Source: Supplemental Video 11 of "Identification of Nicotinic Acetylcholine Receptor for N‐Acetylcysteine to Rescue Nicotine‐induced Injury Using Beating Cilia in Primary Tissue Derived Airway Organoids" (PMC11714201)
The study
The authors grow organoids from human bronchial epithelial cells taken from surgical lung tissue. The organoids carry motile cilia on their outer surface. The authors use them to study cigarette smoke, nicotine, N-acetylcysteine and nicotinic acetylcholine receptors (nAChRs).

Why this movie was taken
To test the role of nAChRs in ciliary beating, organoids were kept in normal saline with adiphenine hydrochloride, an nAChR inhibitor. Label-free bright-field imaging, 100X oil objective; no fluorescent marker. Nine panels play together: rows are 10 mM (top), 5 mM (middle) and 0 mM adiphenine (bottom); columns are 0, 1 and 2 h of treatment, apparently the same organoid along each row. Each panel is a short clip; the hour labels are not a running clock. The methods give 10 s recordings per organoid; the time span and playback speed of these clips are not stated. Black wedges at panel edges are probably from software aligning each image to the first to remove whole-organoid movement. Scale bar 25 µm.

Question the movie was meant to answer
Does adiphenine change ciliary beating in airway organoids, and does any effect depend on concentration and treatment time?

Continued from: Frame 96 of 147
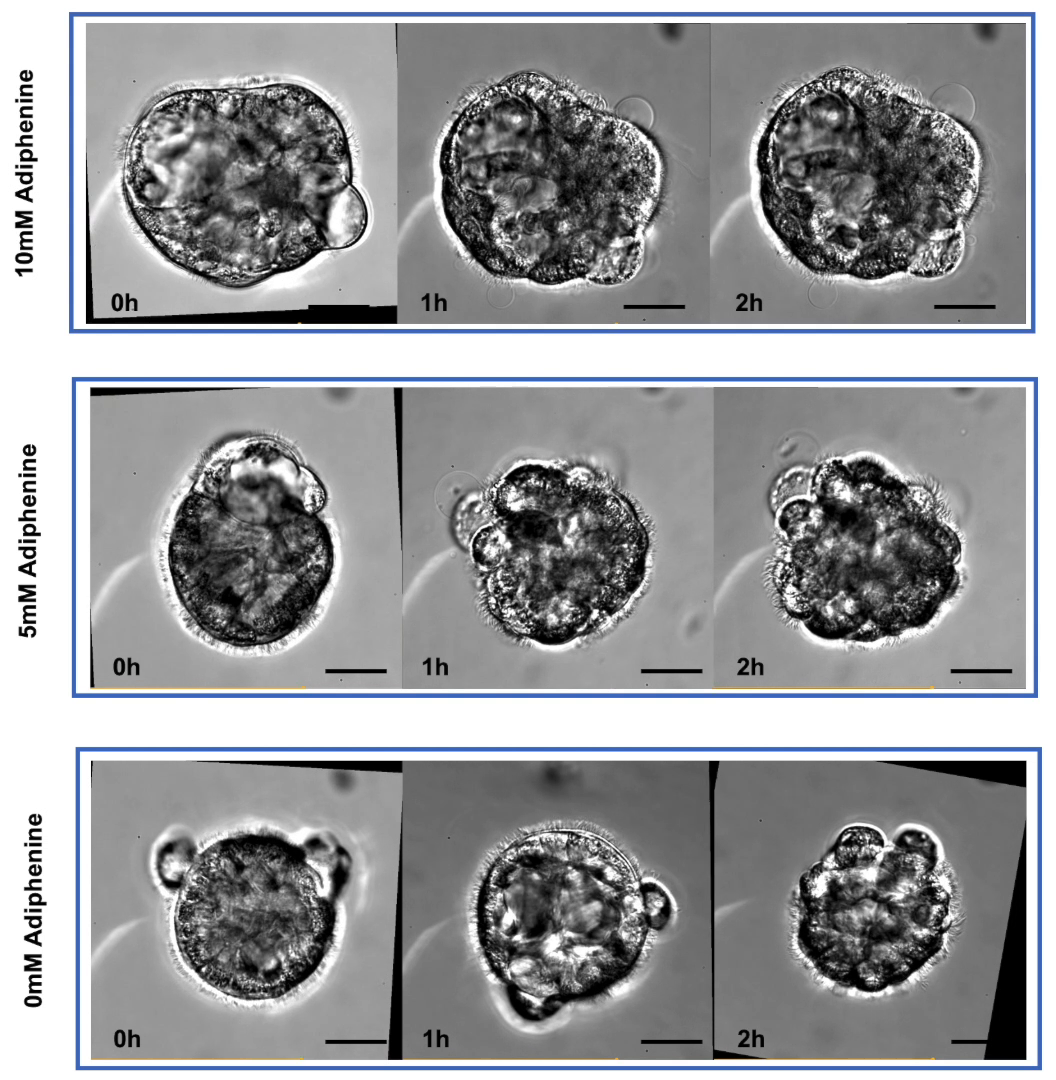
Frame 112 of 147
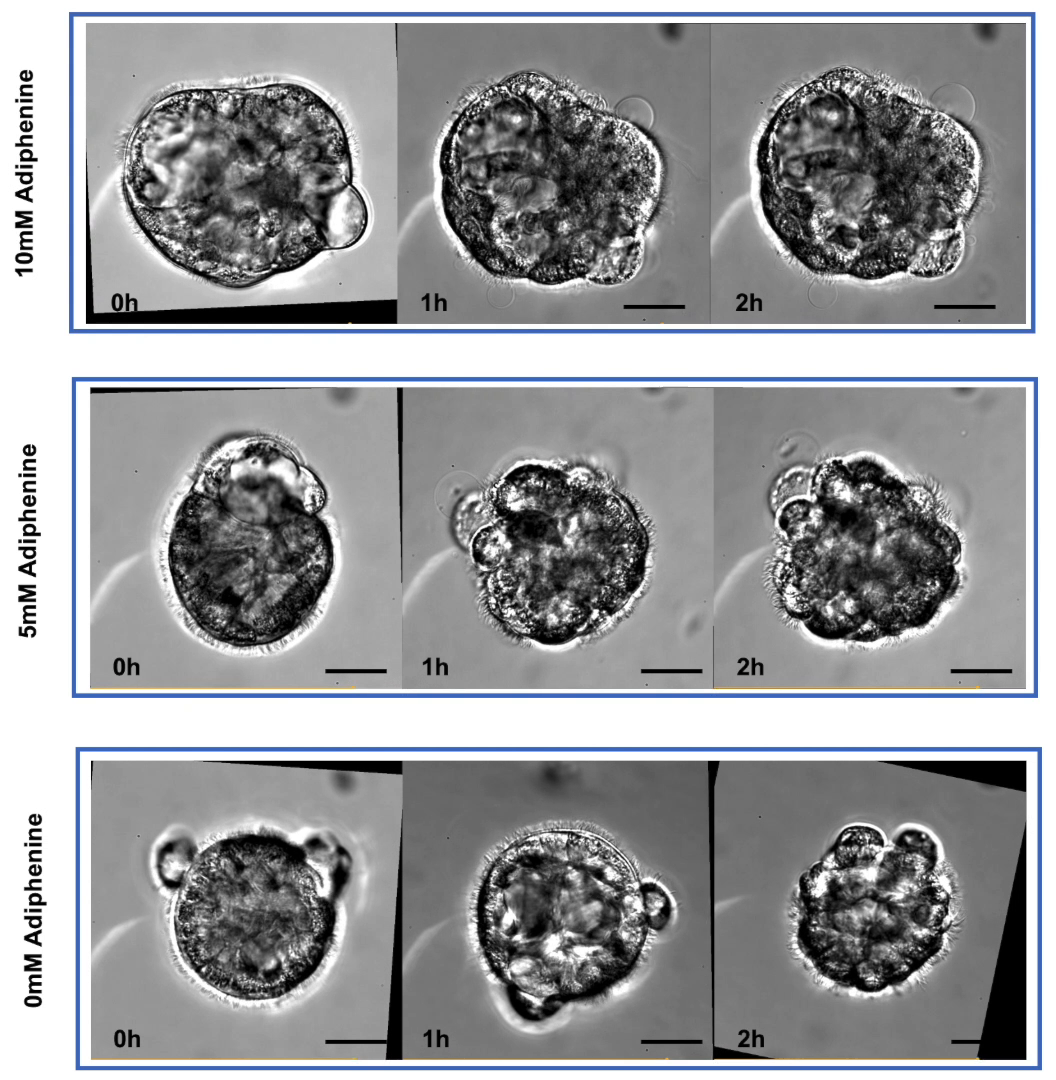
The untreated organoid at 2 h is probably still driven by its cilia, turning by almost another two degrees in the same sense while its lobes hold their arrangement. At this size viscosity overwhelms inertia, so a body stops almost as soon as the force stops. Its continued turning therefore needs a force now, from dynein still spending ATP or from a saline current, and its moving fringe supports the first.

The 10 mM organoid at 0 h mainly drifts sideways and barely turns: its alignment gap widens almost evenly along its length. Uneven ciliary thrust can give a net push as well as a torque, but passive drift or stage movement would look the same, so this is weaker evidence for cilia than turning. The 5 mM organoid at 0 h continues its backward swing by more than a degree, so its net torque is not constant.

The 10 mM organoid at 1 and 2 h shows no turn, drift or ciliary movement. The 5 mM organoid at 1 h also stays nearly in place, yet its tufts keep beating, so a body can be still while its cilia work.

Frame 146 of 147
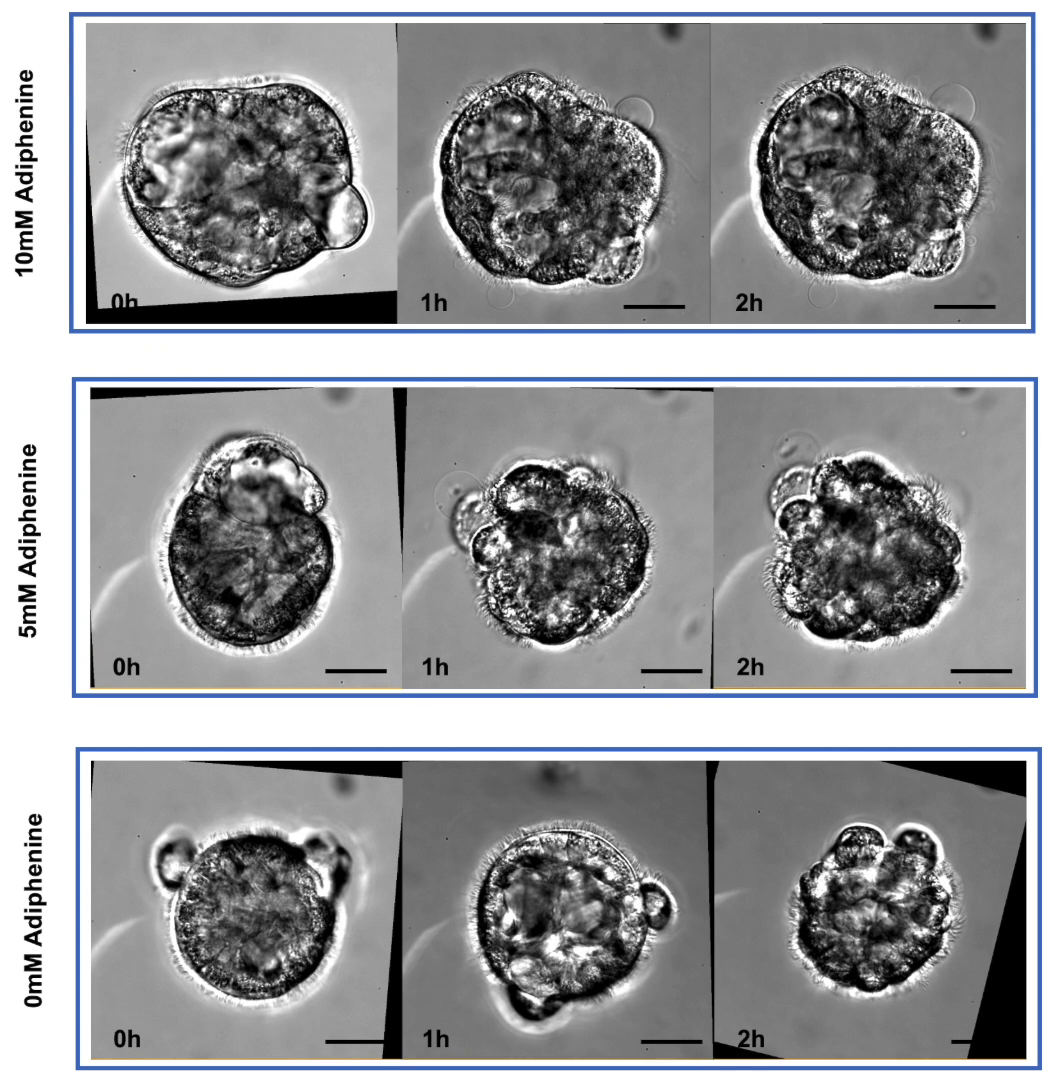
The cilia of the 5 mM organoid at 1 h are still beating, and their thrust now probably turns the body: after staying nearly level, its alignment gap slants by a little over a degree, while its balloon keeps its arrangement. A slow saline current could turn it too, but could not repose the tufts one by one. At 2 h the same organoid keeps only a few moving patches and shows no clear turn. The 10 mM organoid at 1 and 2 h shows neither turning nor moving cilia.

That order fits inhibition that grows with dose and time, and the fringe shows it directly, although it rests on one organoid per row. The untreated organoid at 2 h gains about two degrees more. At 0 h, the 5 mM organoid reverses again and turns forward by more than a degree and a half, and the 10 mM one turns by just under a degree, with drift. The balloons remain stable. Whether cilia fail through nicotinic block or general toxicity would need beat frequency, washout and a more selective antagonist.

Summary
Multiciliated cells on these apical-out organoids face the saline. Their dynein motors bend each cilium, and uneven thrust can turn the whole body. Cilia stayed attached in every condition. Throughout the clips, tips kept changing pose around most of the fringe at 0 h in every row and in the untreated organoid at 1 and 2 h. At 5 mM, moving cilia occupied about seven-tenths of the outline at 1 h and under a fifth, in patches, at 2 h. At 10 mM, no fringe movement was detectable at 1 or 2 h, although small drifting material inside the same body could be seen to move.

Slower body movement appeared as widening alignment gaps. From frames 1 to 146 the untreated organoid turned about twelve degrees at 2 h and about four at 0 h, but hardly at 1 h. The 10 mM organoid at 0 h turned about three degrees or slightly more, with steady drift. The 5 mM organoid at 0 h rocked by one to two degrees, reversing after about frame 74 and again after about frame 115; at 1 h it turned about a degree, late. Neither drug-treated organoid clearly turned at 2 h, nor the 10 mM one at 1 h. Pale balloons, probably membrane blebs, were already present at 1 and 2 h and stayed stable. Real elapsed time within the clips is unknown.

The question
Yes, for the organoids shown. Adiphenine suppresses ciliary movement, and the effect grows with concentration and time: at 10 mM it is gone by 1 h, while at 5 mM most of the fringe still moves at 1 h and only patches at 2 h. The untreated organoid beats at all three times, so two hours in saline does not explain the loss. Body turning is a poorer measure, because the untreated organoid at 1 h beats strongly yet barely turns.

The movie has one organoid per row, and its sparse images give no beat frequency, so modest slowing in the active fringes would be missed. It also does not report the cause. Millimolar adiphenine could act through nicotinic receptors, muscarinic receptors or general toxicity.

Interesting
1. The untreated organoid at 2 h turns in one sense throughout (frames 1–146), whereas the 5 mM organoid at 0 h rocks back and forth. Beat directions on the first may be partly aligned, giving a standing torque, while opposing patches on the second nearly balance. Confidence is low to moderate, because a current could cause one-way turning. Tracer beads, raw unaligned recordings and basal-foot staining for beat polarity would test it.

2. The 5 mM organoid at 1 h carries balloons although most of its fringe still beats, so these two signs of drug action may separate. The 10 mM balloons look nearly the same at 1 and 2 h. Blebs in blebbing cells usually retract in 1–2 minutes as the cortex re-forms (PMC4632591), so these cells may have lost that repair. I am fairly sure the balloons persist and less sure they are blebs. Membrane and actin dyes, propidium iodide, ATP assays and washout would help.

3. At 5 mM, 2 h, a few patches beat beside motionless tufts. Multiciliated cells may differ in receptor number, drug uptake or energy reserve, each stopping at its own threshold. I am confident about the patchiness and unsure of the cause. Imaging calcium, ATP and beating in the same cells during drug entry and washout would test it.

4. The untreated organoid also looks lobed by 2 h, with rounded cells at its edge at every time, yet its cilia keep beating. If the saline lacks calcium and glucose, weakened cadherin junctions or starvation could contribute to the shape. Confidence is low, since rotation or focus may explain it. Comparing plain saline with calcium- and glucose-containing buffer, with E-cadherin imaging, would test it.

